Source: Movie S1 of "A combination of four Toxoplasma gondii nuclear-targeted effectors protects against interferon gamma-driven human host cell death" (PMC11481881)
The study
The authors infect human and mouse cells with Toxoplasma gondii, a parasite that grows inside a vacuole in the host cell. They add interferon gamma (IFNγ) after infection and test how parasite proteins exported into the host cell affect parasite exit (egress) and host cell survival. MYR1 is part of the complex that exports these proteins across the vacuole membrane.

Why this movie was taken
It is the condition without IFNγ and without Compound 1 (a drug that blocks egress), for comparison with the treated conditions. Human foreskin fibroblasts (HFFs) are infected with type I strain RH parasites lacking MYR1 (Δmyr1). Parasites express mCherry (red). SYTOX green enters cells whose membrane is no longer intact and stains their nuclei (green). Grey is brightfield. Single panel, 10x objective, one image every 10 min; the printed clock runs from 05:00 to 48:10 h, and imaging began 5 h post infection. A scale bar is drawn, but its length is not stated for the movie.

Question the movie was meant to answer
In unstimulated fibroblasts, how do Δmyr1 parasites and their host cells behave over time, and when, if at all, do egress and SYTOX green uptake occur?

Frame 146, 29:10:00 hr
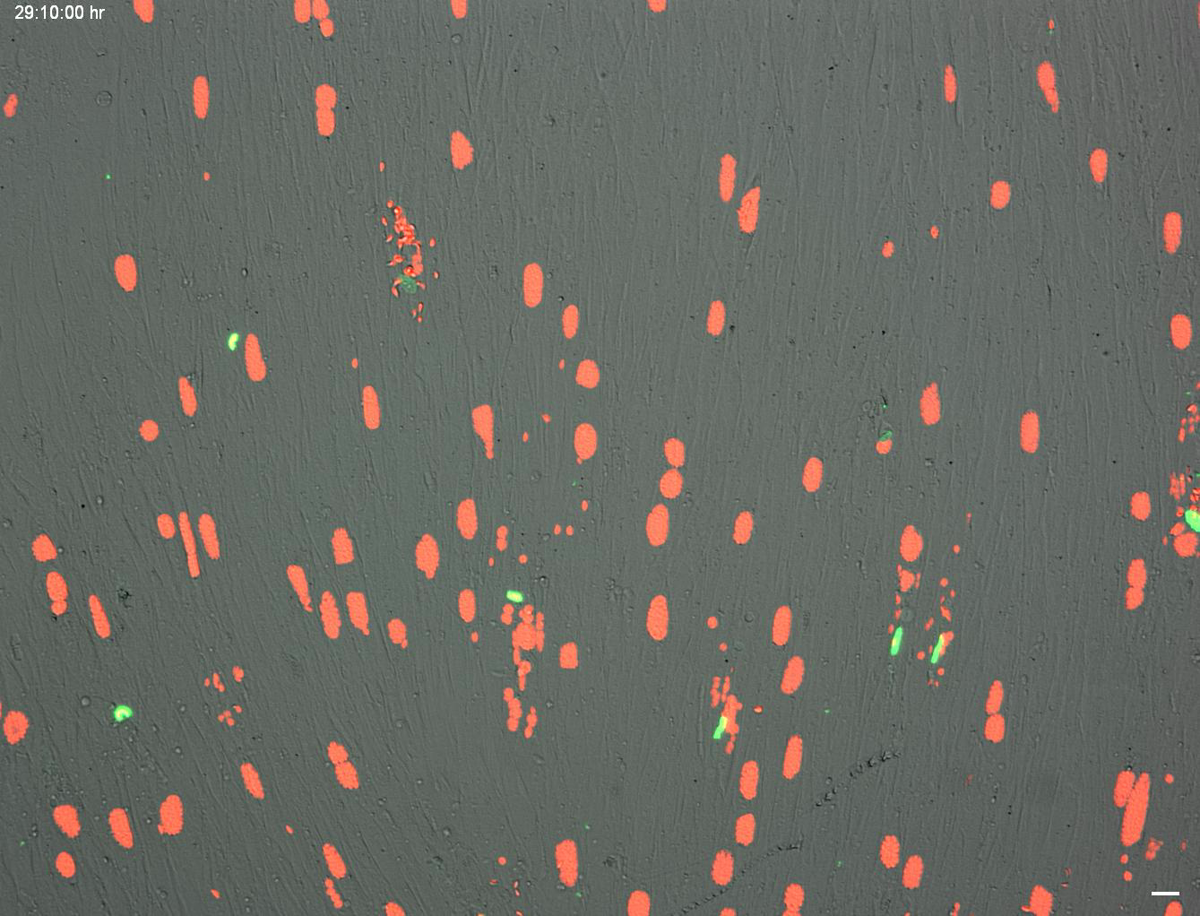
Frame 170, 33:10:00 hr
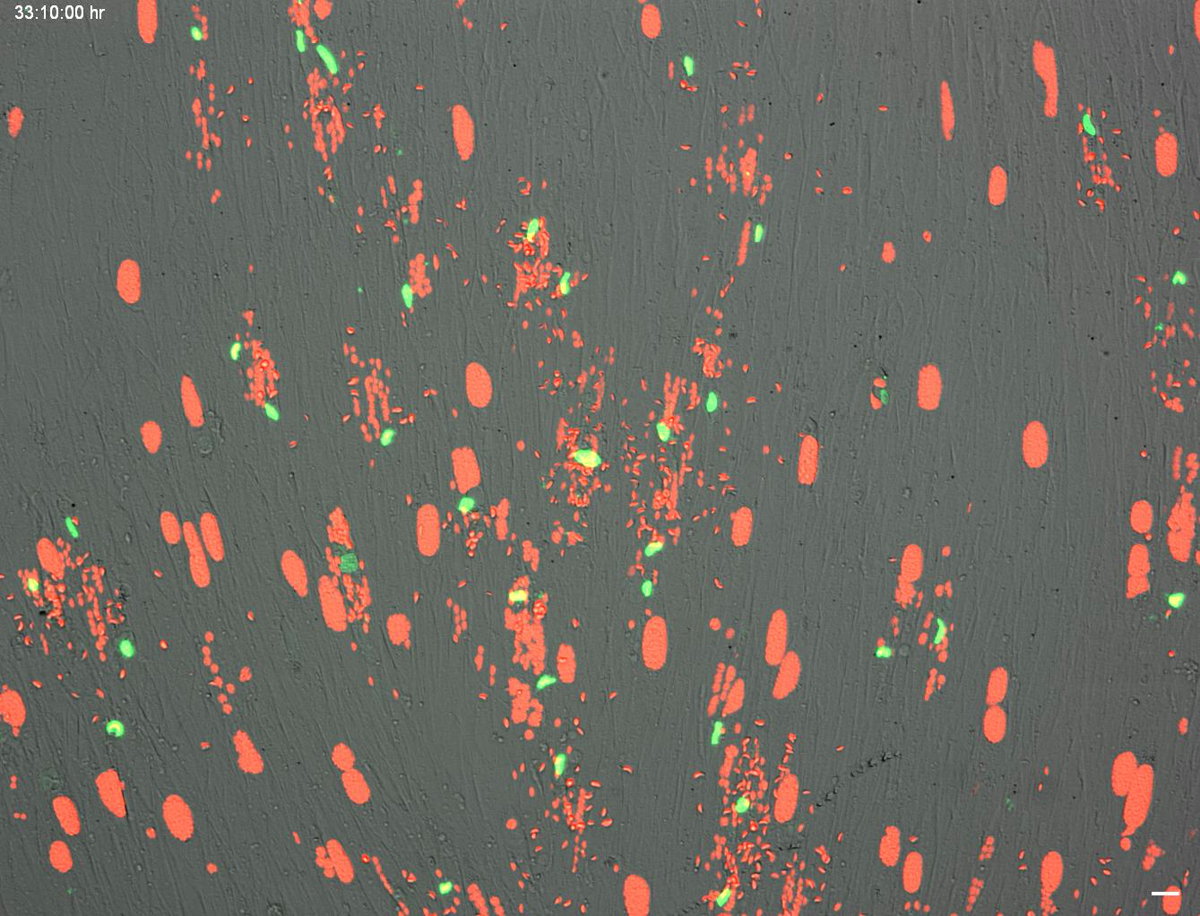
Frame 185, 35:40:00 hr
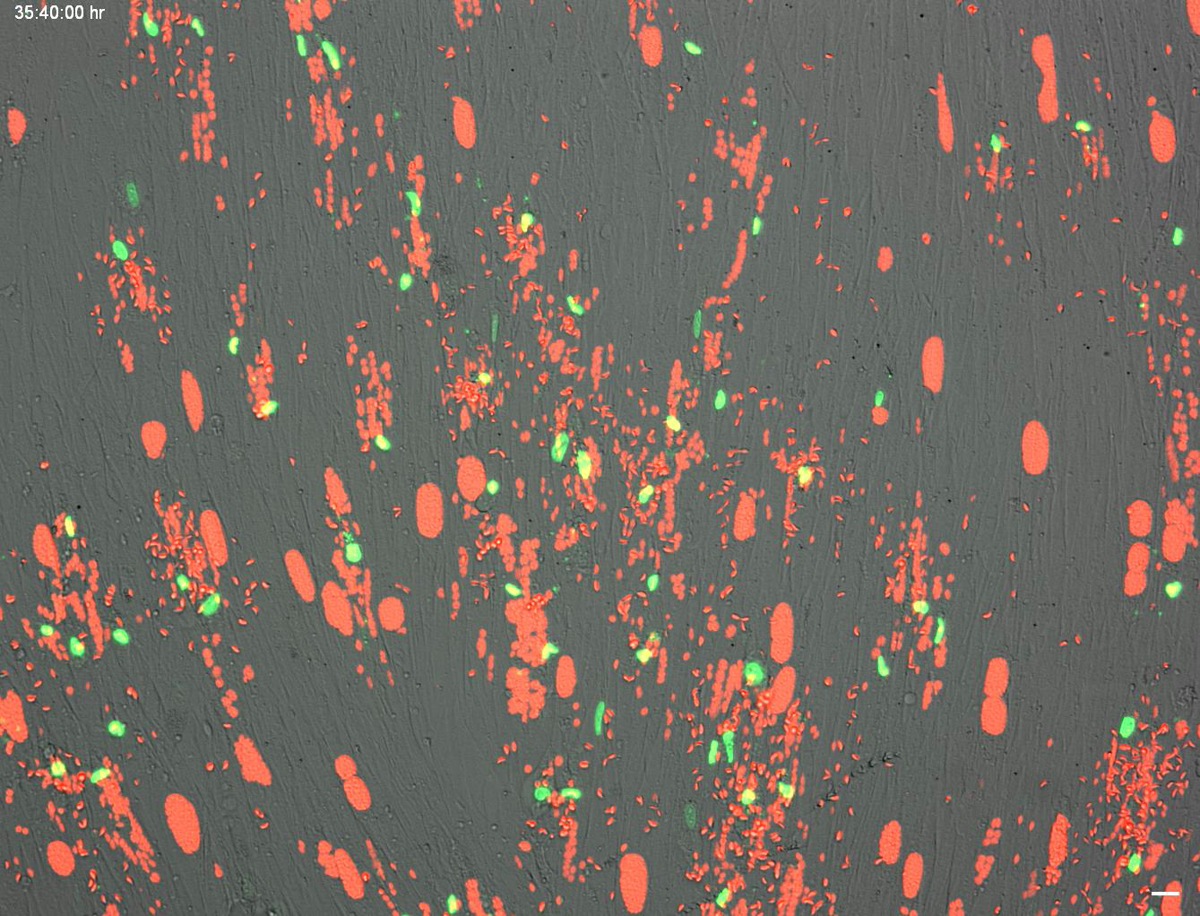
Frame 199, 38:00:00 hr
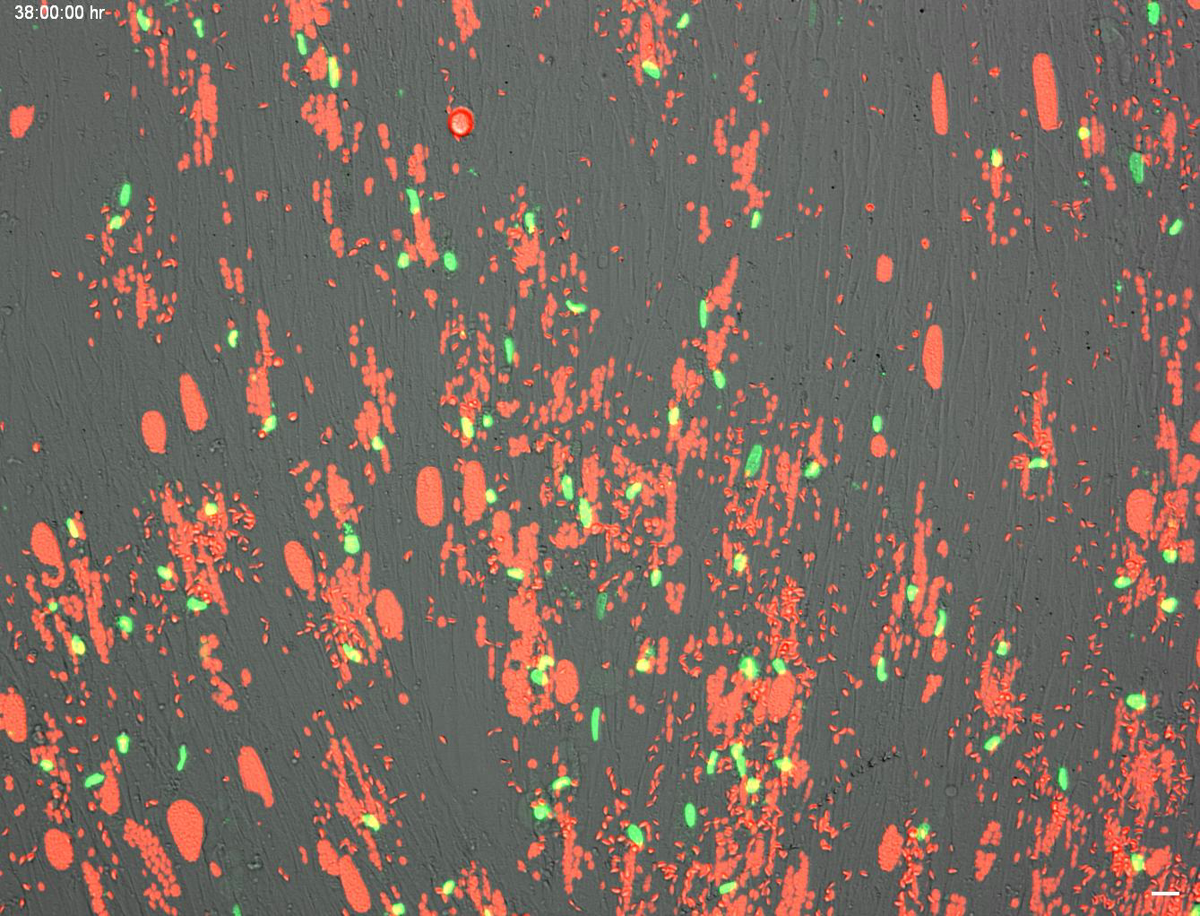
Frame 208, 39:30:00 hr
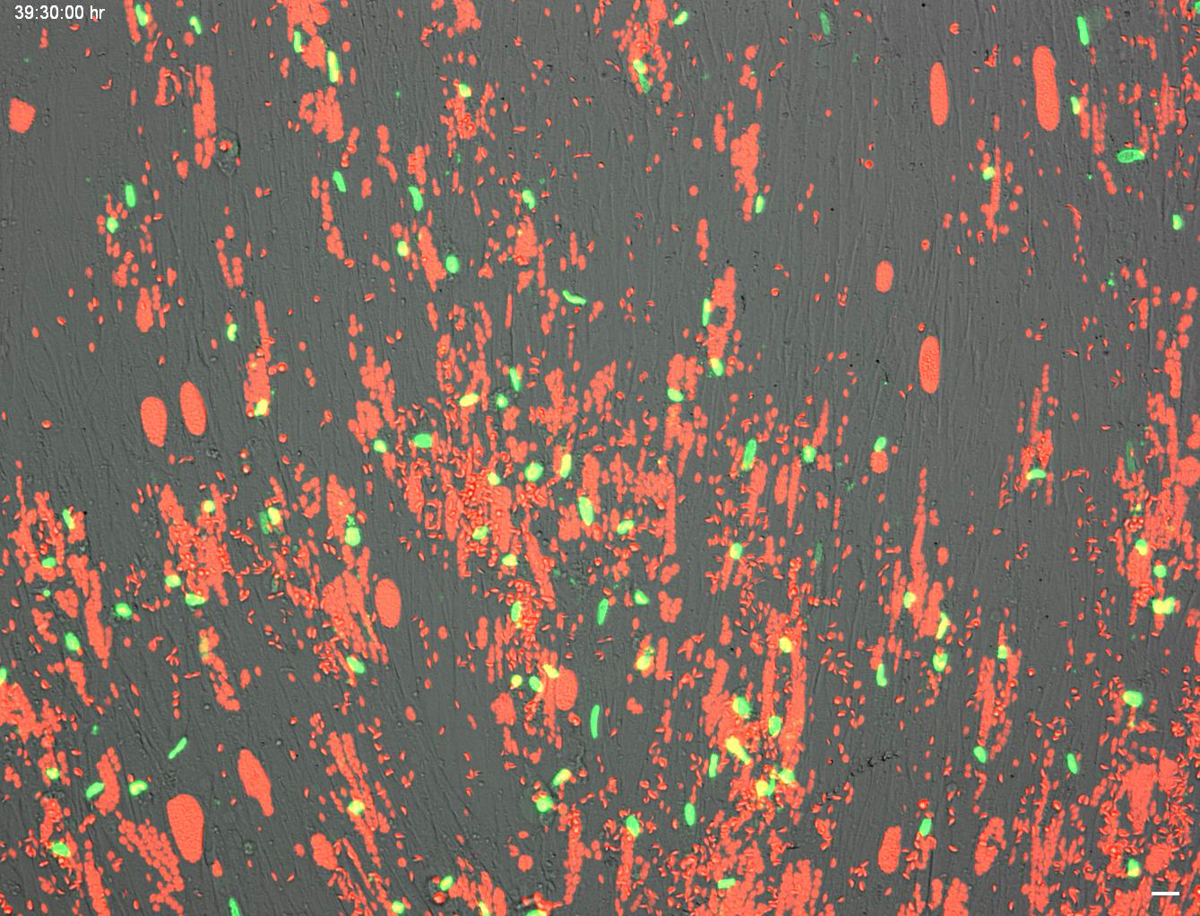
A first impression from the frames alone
Hosts contract, and in two cases leak, before parasites leave. Several hosts draw in or ball up around packed parasites while excluding SYTOX. In two, the nucleus is faintly stained while the vacuole is still packed (31:50 and 34:10), and dispersal follows within about 10 to 20 min. This reverses the simple order in which exit ruptures the host. Inference: host ion or cytoskeletal failure could trigger exit, since potassium loss from a damaged host is known to promote egress. Alternatively, parasites already motile inside, or early vacuole rupture, could drive the contraction. Most other vacuoles open without visible rounding, so two routes may coexist.

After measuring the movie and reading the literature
Some fibroblasts ball up before parasites burst out
In 5 of 40 scored exits, an untreated infected fibroblast drew in around a still-packed parasite sac for roughly 20 to 70 minutes before the parasites scattered, but only one clear case leaked dye before exit, and what starts the contraction was not tested.

The question of what starts host contraction, and whether it triggers exit, cannot be settled here: no faster imaging, ion or calcium reporter, vacuole reporter or wild-type movie exists in these files. What can be settled is order of appearance.

The usual picture of Toxoplasma exit is that parasites break out and the host then leaks. Movie S1 mostly follows it. Of 40 packed-to-dispersed events that I accepted by eye, 28 had no earlier green nearby; in 26 of those SYTOX appeared only at or just after dispersal, and in 2 not at all.

Five of the 40 contract first. All three named hosts do, though the left one only by 15%. One vacuole shortens from 53 to 28 pixels in 50 minutes; another from 52 to 33, mostly within 20. The reader missed a strong one at (472,376), where the host blebs and balls up, unstained, for about 50 minutes before bursting. The fifth is slow and milder.

The claim that hosts leak first is weaker. One of the two named cases holds: at frame 176 the nucleus stains while the vacuole is a closed ball, and parasites scatter by 177. In the other, parasites are already separating. A further vacuole stayed packed two to three frames after an adjacent nucleus stained, but another vacuole had just opened there.

With Compound 1, which blocks exit, I saw three hosts contract around packed vacuoles without IFNγ and three with it. In one of each followed closely, staining came about four hours after contraction, and within about an hour, with parasites still inside. Contraction and leakage therefore do not need exit. These hosts are late or IFNγ-treated, so they may fail for other reasons. Against a host-first reading, two untreated vacuoles turn granular as soon as they shorten, as early parasite activity might cause; two others first shorten while smooth. Loose parasites nearby leave outside injury possible.

The paper reports rounding and leakage when exit is blocked under IFNγ, and 10% death with Compound 1 alone; it considers cell death as a trigger. Its untreated example shows exit first without rounding. I did not open the supplementary figure images. Host breakdown prompting exit is long known, although permeabilisation in high potassium gives little exit. What remains is a modest, apparently unreported detail in one untreated movie of Δmyr1 parasites; its cause, and any link to MYR1, are untested.

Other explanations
1. Early parasite activity or vacuole rupture drives contraction: about 30%. For: granularity rises with shortening in (797,482) and left case. Against: contraction with exit blocked; smooth early phase in two cases.
2. Contact or invasion by parasites freed next door injures the host: about 12%. For: loose parasites near the left, upper, middle and right cases. Against: many hosts with loose parasites nearby do not round (an impression; not counted).
3. Host mitotic rounding: about 4%. For: round, bright rim, strands. Against: no division seen; the host then stains.
4. Stained nucleus belongs to a neighbour: true of several early-green scores, e.g. near (64,806); possible for (587,410); unlikely for (797,482), where stain lies at the contracted rim and brightens in place.
5. Focus or display artefact: about 2%. Neighbours stay unchanged. Rounding lifts the cell, which accounts for the halo.

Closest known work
Nearest opened: PMC11481881 (the source). Same: infected fibroblast rounds, then leaks, parasites still inside. Differs: exit blocked, mainly with IFNγ. Left as new: the 5 of 40 contractions before natural exit in untreated cells.
PMC4223073 (opened): cites Moudy 2001 (potassium loss on host breakdown triggers egress) and Persson 2007 (death receptor or perforin triggers egress). Same idea, imposed stimuli, no contraction sequence. It counts partly against a simple leak trigger: digitonin permeabilisation in high potassium at neutral pH gave little egress.
Not opened, search results only: PMC5703069 (TNF-induced egress, HFF), PMC4534117 (nitric oxide, HFF), PMC11731718 (malaria vacuole rounding before rupture).
Recalled only, not found by my searches: Niedelman 2013 (fibroblast death and early egress), Chandramohanadas 2009 (host calpain).

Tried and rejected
Track ends as egress calls: 23 of 63 rejected as merges, drift or unclear. Automatic contraction calls (length ratio below 0.75): 9, 1, 7, 7 hits in S1-S4; several are vacuole splitting or segmentation changes, so they are not rates and conditions cannot be compared. Green-pixel onset alone: contaminated in 12 of 40, checked by eye. Mitosis and focus considered unlikely. In my first draft I cited a smooth early phase for the left case; a check shows its granularity already rising, so I withdrew it. One movie per condition and no wild type: dependence on MYR1 is untestable.

